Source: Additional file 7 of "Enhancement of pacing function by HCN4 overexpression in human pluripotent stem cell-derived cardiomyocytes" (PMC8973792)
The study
The authors insert human HCN4, which encodes a channel carrying the pacemaker current, together with EGFP into the AAVS1 locus of human induced pluripotent stem cells, differentiate the cells into cardiomyocytes, purify them with glucose-free lactate medium, and test in vitro what the added HCN4 does to beating and pacing.

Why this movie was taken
It is one of three drug-response movies of HCN4-overexpressing cardiomyocytes (no treatment, ivabradine, isoproterenol). This one is with 10 µmol/L ivabradine, an HCN channel blocker. Purified cells were plated on laminin-fragment (iMatrix-511)-coated plates at 100,000 per cm² and incubated for 4 days before beating was counted by eye for 15 s under an optical microscope. Single panel, transmitted light; no fluorescent marker is shown, so contraction is seen only as movement of the cell layer. No clock or scale bar is printed; frame interval, time since drug addition and magnification are not stated.

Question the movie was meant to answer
Do these cardiomyocytes contract in the presence of ivabradine, and if so, how often and how regularly?

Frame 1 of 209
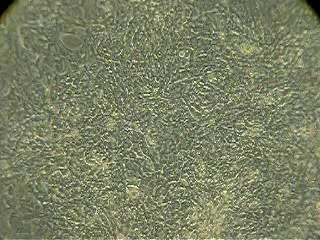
The cardiomyocytes form a nearly continuous sheet, with densely packed cell bodies and refractile borders across the field. A few thicker patches and rounded bodies interrupt it, probably piled-up or dead cells and vesicles. Such contact would let gap junctions couple the cells electrically, though transmitted light cannot show the junctions.

In pacemaking heart cells, HCN4 opens on hyperpolarization after each beat and admits an inward, mainly sodium current that helps bring the membrane back to threshold. The action potential then admits calcium, which triggers release from the sarcoplasmic reticulum and shortens the sarcomeres. Added HCN4 should steepen that diastolic ramp. Ivabradine enters the open channel from the cytosolic side and blocks the pore, so it should flatten the ramp and lengthen the interval between beats. It need not stop beating: calcium release driving sodium-calcium exchange, together with the weak resting potassium current typical of stem cell-derived cardiomyocytes, can sustain automaticity. At 10 µmol/L, ivabradine may also affect other channels, including hERG.

The sheet looks intact, with no widespread rounding or detachment, so the drug has not grossly damaged it. A single frame cannot tell whether the cells are contracting or at rest; that requires displacement and recoil in later frames.

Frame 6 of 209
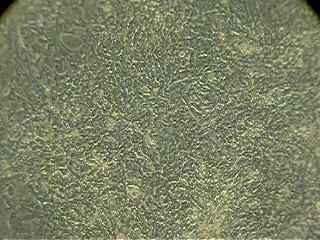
The cardiomyocytes contract and begin to relax within these five frame steps, so the sheet beats in ivabradine. At frame 3 groups of cells shift together: those around the rounded body are drawn toward the thicker patch beside it, while other patches move in different directions, and by the current frame most are on their way back. Opposed movement in neighbouring groups, followed by recoil, is what shortening cells tethered to one another give; a knock to the dish would carry everything the same way.

The travel is tiny, at most a few tenths of a percent of the field's width, probably because the cells are held by the laminin fragment and by each other.

An action potential has presumably let in calcium and released more from the sarcoplasmic reticulum, and SERCA and sodium-calcium exchange are now clearing it. The cells along the central border recover later than those by the thicker patch. One beat shows that HCN block has not silenced the sheet, but sets no rate. Its onset cannot be timed, because the second frame repeats the first.

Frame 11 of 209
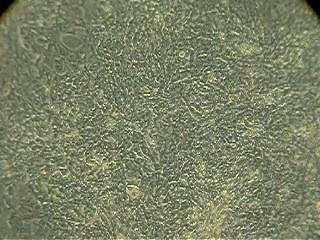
The cardiomyocytes finish relaxing from the beat at frame 3. The cell groups that had been drawn together slide back smoothly, and by frames 10 to 11 nearly all of the displacement is gone. A fast pull followed by a recovery of about eight frames is the usual shape of a cardiac twitch: calcium release is abrupt, whereas SERCA and sodium-calcium exchange take longer to lower cytosolic calcium and free the sarcomeres.

The texture beside the rounded body sharpens around frame 9, but the cells there only continue their return, so this is probably a video-compression change and not a new contraction.

No second beat interrupts the relaxation, so nothing here suggests an early afterdepolarization strong enough to move the cells. The sheet now enters diastole, the phase in which HCN current normally helps depolarize the membrane and in which ivabradine should act.

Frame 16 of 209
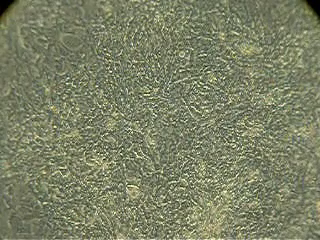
The cardiomyocytes rest. After the last trace of recoil the rounded body, the branching borders above it and the long border in the centre hold their spacing, with no inward pull. The texture sharpens around frame 14 across several groups of cells without moving their borders, so this looks like video compression and not shortening.

This is a true diastole, since it follows a completed twitch: cytosolic calcium is presumably low, the sarcomeres are slack and the membrane is drifting back toward threshold. Blocked HCN4 would make that drift slower, leaving more of it to calcium-driven sodium-calcium exchange and any HCN current that remains. The pause fits that action, but its length alone cannot be assigned to the drug, because unblocked cells also rest between beats.

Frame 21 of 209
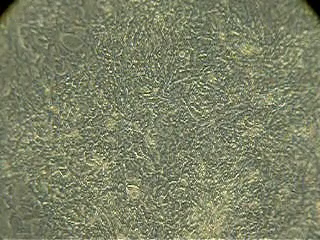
The cardiomyocytes stay relaxed to frame 20 and then start a new contraction in the current frame. The cells around the rounded body and the thicker patch have already moved most of the way to their contracted position, while those near the vesicle-like structure have hardly moved.

This head start suggests that excitation reaches the cells by the thicker patch first and is only now spreading to the rest, as expected when an action potential passes through gap junctions. Movement is an indirect sign of that, because shortening cells also tug on neighbours that have not yet fired.

The membrane has therefore reached threshold again despite ivabradine. About ten frames of visible rest came between the end of the last relaxation and this beat, so the pacemaker ramp, slowed or not, still completes.

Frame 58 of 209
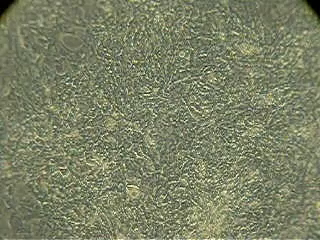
The cardiomyocytes beat twice, with greatest movement near frames 22 and 42, and rest again by the current frame. Both beats move the same cells in the same directions: the region of the rounded body is drawn toward the thicker patch, and the cells along the central border follow. With the beat at frame 3 this gives an interval of about 20 frames.

Each contraction develops in one or two frames, loses half of its displacement in about five more and is over by about ten, leaving the sheet still for roughly the second half of the cycle. Fast calcium release, slower calcium clearance and then a diastole in which the membrane climbs back to threshold would explain this sequence.

The repeated pattern suggests that one pacemaker region drives the field through coupled cells. HCN4 block should lengthen the still phase, but that needs the untreated cells to judge. The sheet returns to its resting shape after each beat, with no contracture or detachment.

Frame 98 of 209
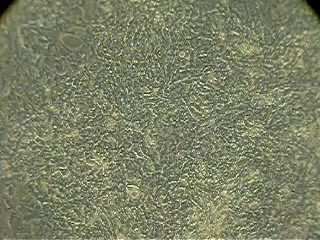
The cardiomyocytes keep a steady beat, contracting near frames 62 and 81 to 82 and relaxing fully after each. The interval stays at about 20 frames and the same cell groups pull the same way as before, so the pacemaker and the spread from it appear stable under ivabradine.

As in the previous beats, the cells around the rounded body and thicker patch move first and those near the vesicle-like structure about a frame later. A compact delay of this kind fits conduction through a well-coupled sheet, although passive pulling contributes an unknown share.

The abrupt texture change at about frame 91 falls in diastole and moves no borders, so it is a compression refresh and not an extra beat. No double twitch or dropped beat occurs, and the sheet builds up no resting tension, which suggests that calcium is cleared before each new release.

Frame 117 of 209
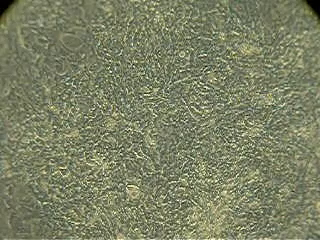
The cardiomyocytes contract again, peaking at frames 101 to 102, and have relaxed by about frame 110. The beat arrives 20 frames after the last one and repeats its movement: the cells around the rounded body are drawn toward the thicker patch, those along the central border follow, and all slide back.

The remaining frames to 117 are still, as diastole should be once SERCA and sodium-calcium exchange have lowered calcium enough to release the sarcomeres. That pause is where residual HCN current and sodium-calcium exchange would be bringing the membrane back to threshold.

The size of the movement matches the earlier beats, so ivabradine shows no progressive loss of contraction over this stretch, and the sheet keeps its architecture and attachment.

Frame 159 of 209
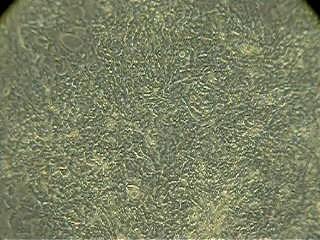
The cardiomyocytes beat twice more, with greatest movement at frames 121 and 141, and are at rest by the current frame. Around frame 141 the cells between the central border and the thicker patch visibly bend their fine borders and then recover, as calcium release shortens the sarcomeres and its removal lets them relax. The beat at 121 moves the same cells in the same way.

The interval remains 20 frames. So narrow a spread from beat to beat points to one dominant pacemaker region, since competing sites would probably shift both the timing and the pattern of movement. Automaticity therefore persists at this dose of ivabradine, whether carried by the HCN current left unblocked or by calcium-driven sodium-calcium exchange; movement cannot tell these apart.

The stillness after each relaxation lasts about as long as the twitch itself. The sheet shows no contracture or detachment.

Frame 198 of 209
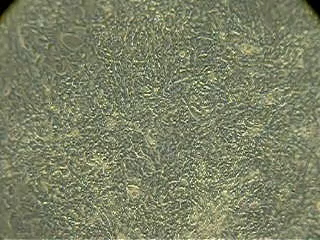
The cardiomyocytes contract at frames 161 and 181, keeping the interval of 20 frames and the same movement of the rounded-body region toward the thicker patch. Each time they relax within about ten frames and rest until the next beat. Their regularity and full recovery suggest that calcium is released and cleared completely in every cycle and that pacing in ivabradine is steady, with no pause or extra beat.

The contraction again begins by the thicker patch and reaches the cells near the vesicle-like structure about a frame later, so the route of activation has not changed.

From about frame 190 the whole view slides slowly in one direction. All cells share this drift, so it comes from the microscope or camera and is neither a contraction nor a change in resting tension; apart from it the sheet lies in its resting shape at frame 198.

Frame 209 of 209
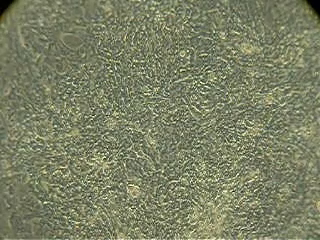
The cardiomyocytes make one more beat, starting at frame 200 and peaking at 201 to 202, and are most of the way back to rest when the movie ends. It comes 20 frames after the beat at 181, as the rhythm predicts, and again moves the cells by the thicker patch first.

The view is still drifting as a whole, which is why the cells between the central border and the thicker patch do not return to quite the same place; once that shared movement is discounted, they contract and recoil as before.

This is the eleventh beat recorded, and neither its size nor its timing departs from the others. The sheet thus beats regularly in ivabradine to the end, sustained by residual HCN4 current, calcium-driven automaticity or both. It stays attached and shows no contracture.

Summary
The cardiomyocyte sheet beats regularly in ivabradine. Eleven contractions peak near frames 3, 22, 42, 62, 81, 101, 121, 141, 161, 181 and 201, about every 20 frames. Each moves the same cells the same way: groups near the rounded body are drawn toward the thicker patch, while other patches move in other directions. The travel is tiny, at most about 0.4% of the field's width. Contraction develops in one or two frames, half of it is lost in about five more, and the sheet then rests for roughly ten. Texture steps at 9, 14 and 91 move no borders and are compression; the slow slide after frame 190 is shared by the whole view.

Known physiology explains such a cycle: diastolic depolarization reaches threshold, calcium release shortens the sarcomeres, and SERCA and sodium-calcium exchange restore rest. Ivabradine blocks open HCN4 from inside the cell (PMC3537762), so it should slow the depolarization; residual HCN current or calcium-driven automaticity may sustain it. The sheet stays attached, without contracture.

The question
Largely answered. The cells contract in ivabradine, and regularly: after the first interval, which a repeated opening frame makes unreliable, the intervals average 19.9 frames and vary by about 0.2, with no pause or extra beat. Opposed local movements that recoil rule out a compression refresh as the cause. The rate per minute is not determined: 20 frames would mean about 90 beats per minute at 30 frames per second, or 45 at 15.

The companion movies beat every 13.4 frames untreated and every 7.4 frames in isoproterenol. If all three were recorded at the same frame rate, which is not stated, beating in ivabradine is about a third slower than untreated. They show different fields, one per condition, so this agrees with HCN block but does not measure the size of the effect.

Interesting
1. The added time is mostly rest. Contraction and relaxation take about 11 frames in ivabradine and 12 untreated, whereas the still phase is about nine frames against one or two. Given equal frame rates, that is what slowing of diastolic depolarization predicts, and the movement is about as large as in the untreated cells. Fairly sure for these fields; mechanism inferred. Action potential recordings at several doses, then with ryanodine or a sodium-calcium exchange inhibitor, would test what carries the remaining pacing.

2. Contraction starts in the cells by the thicker patch and reaches those near the vesicle-like structure about one frame later, in the same order in every beat checked. One pacemaker region outside or at the edge of the field may drive a coupled sheet. The order is fairly sure; its cause is not, because movement includes passive pulling, and line-by-line camera readout could add a delay of up to a frame. The isoproterenol movie does not show the same direction, which argues against readout alone. Voltage mapping would settle it.

3. Most of the field moves, but by very unequal amounts, and some cells hardly move. The quieter cells may be non-contractile, tightly anchored or balanced between opposing pulls. No double twitch appears, so any hERG block at 10 µmol/L (ivabradine inhibits this current in stem cell-derived cardiomyocytes, PMC8138577) does not visibly cause extra contractions; weak afterdepolarizations need not move cells. Staining for troponin and connexin 43, and action potential recordings compared with a selective hERG blocker, would test these.

